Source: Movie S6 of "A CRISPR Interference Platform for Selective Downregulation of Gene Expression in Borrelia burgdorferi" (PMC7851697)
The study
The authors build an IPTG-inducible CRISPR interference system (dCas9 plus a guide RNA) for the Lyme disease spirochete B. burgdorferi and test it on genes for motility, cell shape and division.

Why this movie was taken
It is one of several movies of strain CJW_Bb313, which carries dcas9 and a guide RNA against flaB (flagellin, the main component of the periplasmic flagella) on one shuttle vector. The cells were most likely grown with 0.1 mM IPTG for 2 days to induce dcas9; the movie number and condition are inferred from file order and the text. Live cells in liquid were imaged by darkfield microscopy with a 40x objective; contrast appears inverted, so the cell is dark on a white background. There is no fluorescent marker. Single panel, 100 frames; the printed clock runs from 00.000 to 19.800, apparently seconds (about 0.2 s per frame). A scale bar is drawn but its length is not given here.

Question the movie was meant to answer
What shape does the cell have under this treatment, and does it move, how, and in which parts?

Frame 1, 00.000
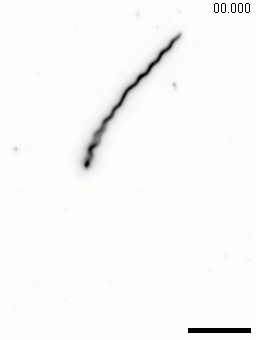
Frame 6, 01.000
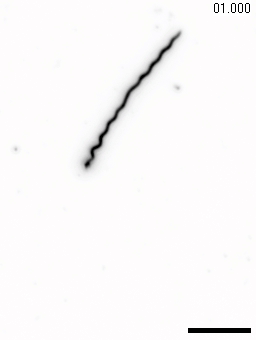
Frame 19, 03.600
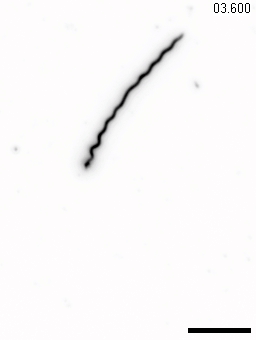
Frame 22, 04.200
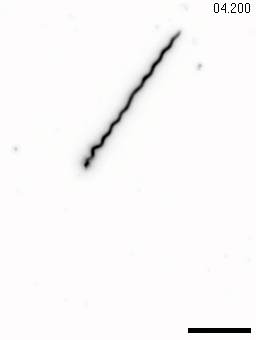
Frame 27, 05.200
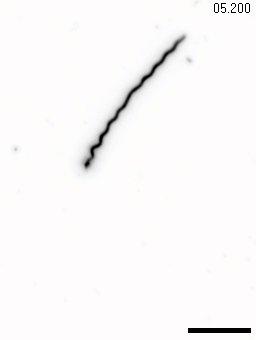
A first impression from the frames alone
Fast motion is confined to one half of a long cell and stops at midcell. Frames: smearing or doubling recurs beyond the tight bends of the tethered half (frames 1, 3, 9, 54, 83, 91, 96, 100). It fades out at or before the straighter midcell stretch, while the free half stays essentially crisp in the same exposures. The deepest bends lie in the same half. Known: Borrelia flagella are anchored near both poles, and flaB mutants are rod-shaped and nonmotile. Inference: the two halves may be future daughters that inherited different amounts of pre-existing flagella after flaB repression, so one half keeps a working bundle and the other has none or a stalled one. Uneven dilution by pole history is not mentioned in the background. The main confound is that the only tethered pole is on the active side.

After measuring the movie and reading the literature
Flagella-depleted Lyme bacterium twitches mainly near one end
One Lyme disease bacterium losing its internal flagella twitches quickly mainly near its one fixed end, fading gradually along the body rather than stopping at the middle; the authors already describe motion confined to the pole region in this movie.

Missing tests come first. The inheritance idea needs flagella counted at both poles, pole age, many cells and uninduced cells pinned at one end. None exists in these files, so the cause stays open.

Borrelia burgdorferi swims by rotating flagella anchored near both poles inside its outer membrane. The authors repress flagellin. The first reader saw fast motion in one half of one cell, stopping at midcell, and suggested unequal inheritance of flagella by future daughters.

The one-sidedness is real in this cell. One pole is fixed to within 0.08 µm. Of 28 frames in 100 with smear above 1.0 px, the strongest point lies in the first 40% in 23, at midcell in 5 and beyond 60% in none. The near-end smear is local, unlike the whole-cell jump in Movie S8.

The midcell stop is not there. Smear falls from 0.25 µm near the pole to 0.14 µm at midcell and reaches its floor near 70%, with no step between 40 and 60%. Some frames smear past midcell. The free half swings slowly, though its bends do not roll.

A weak driver near the tethered pole, damped along a flexible body, is the simplest account. Against it, 4 of 10 midcell smears occur without a near smear, and a rough drag estimate gives 2-5 µm, shorter than the 8-11 µm measured. Whether the free end lacks filaments, has stalled motors or only lacks a tether cannot be told.

Elsewhere the picture is mixed. S5 is one-sided (41 of 53 events in the first 40%, one beyond 60%) at an end that moves. S4 is not one-sided. Two control cells in S2 smear on both sides, but they are short, unpinned and translating. S7 and S8 lack the twitch. Two of three actively moving induced cells is too few to generalize.

The paper already says that motion in Movie S6 was reduced to twitching or localized at the cell pole region. Its tomograms show short or missing polar filaments and none at midcell; Fig. S5 shows straighter still cells. It does not show both poles of an induced cell or discuss inheritance in passages read. Later papers tie flagellar assembly to division.

Verdict: the polar twitch is genuine and already reported; the midcell boundary is an over-reading; unequal inheritance is untested.

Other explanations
1) Future daughters inherited unequal flagella (the reader's reading). Needs filament counts at both poles, pole age and many cells: none available. For: 2 of 3 actively moving induced cells are one-sided and 0 of 2 control cells; the active end in S5 is mobile (SD 0.95 µm). Against: no midcell step; no division mark seen; S4 not one-sided; in S5 bends also change along the rest of the body. About 10%.
2) Tether alone: equal drive, visible only where the body is held. Needs uninduced cells pinned at one pole: none available. For: the only pinned pole is on the active side and smear peaks just beyond it. Against: S5's active end moves; a free pole with an equal bundle should roll or bend its own half, and this one does not. About 18%.
3) One bundle rotating, the other paused or stalled. Asymmetric rotation in Borrelia mutants is known here by title only. Not separable at 5 frames per second. About 10%.
4) Focus, stage jump or flow as the cause of the near-end smear: about 2%.

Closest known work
PMC7851697 (source, opened): nearest; same cell, pole-localized twitching stated. New here is only the measured fade and the absence of a midcell step, in one cell.
PMC11607428 (FlgV, opened): flgV-deficient cells have fewer, shorter filaments and motility defects; FlgV-GFP marks poles and midcell. No one-sided motion in passages read.
PMC13712777 (FlhG, opened): flagellar assembly coordinated with division; uneven flagellar number without flhG. No one-sided motion after flaB depletion in passages read.
Li et al. 2002 PNAS, asymmetrical flagellar rotation in nonchemotactic mutants: title only, from a reference list; PMC122919, which I guessed from memory as its id, is not in the open collection. FliG1 mutants: recalled lead, not found by search, untested.

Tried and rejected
Sharp midcell boundary: rejected. Entirely still free half: rejected, it swings slowly. Focus, stage or display artefact for the near-end smear: rejected. One-sided twitching always needs a pinned pole: contradicted by S5. Near-end driver explains every smear: rejected, 4 of 10 midcell smears lack one. One-sidedness as a general trait of induced cells: rejected, S4 lacks it. Limits of the measure: it also responds to translation, debris and cell ends (S7 lower cell 15 events, S8 15 events); the 11-event profile was biased to near-end events, so the 28-event profile replaces it; frame 98 counted as far blur in a check and I judged it by eye as next to midcell; labels printed for the mid and far lists in a check misstate their thresholds (code used 1.0 and 0.8 px).

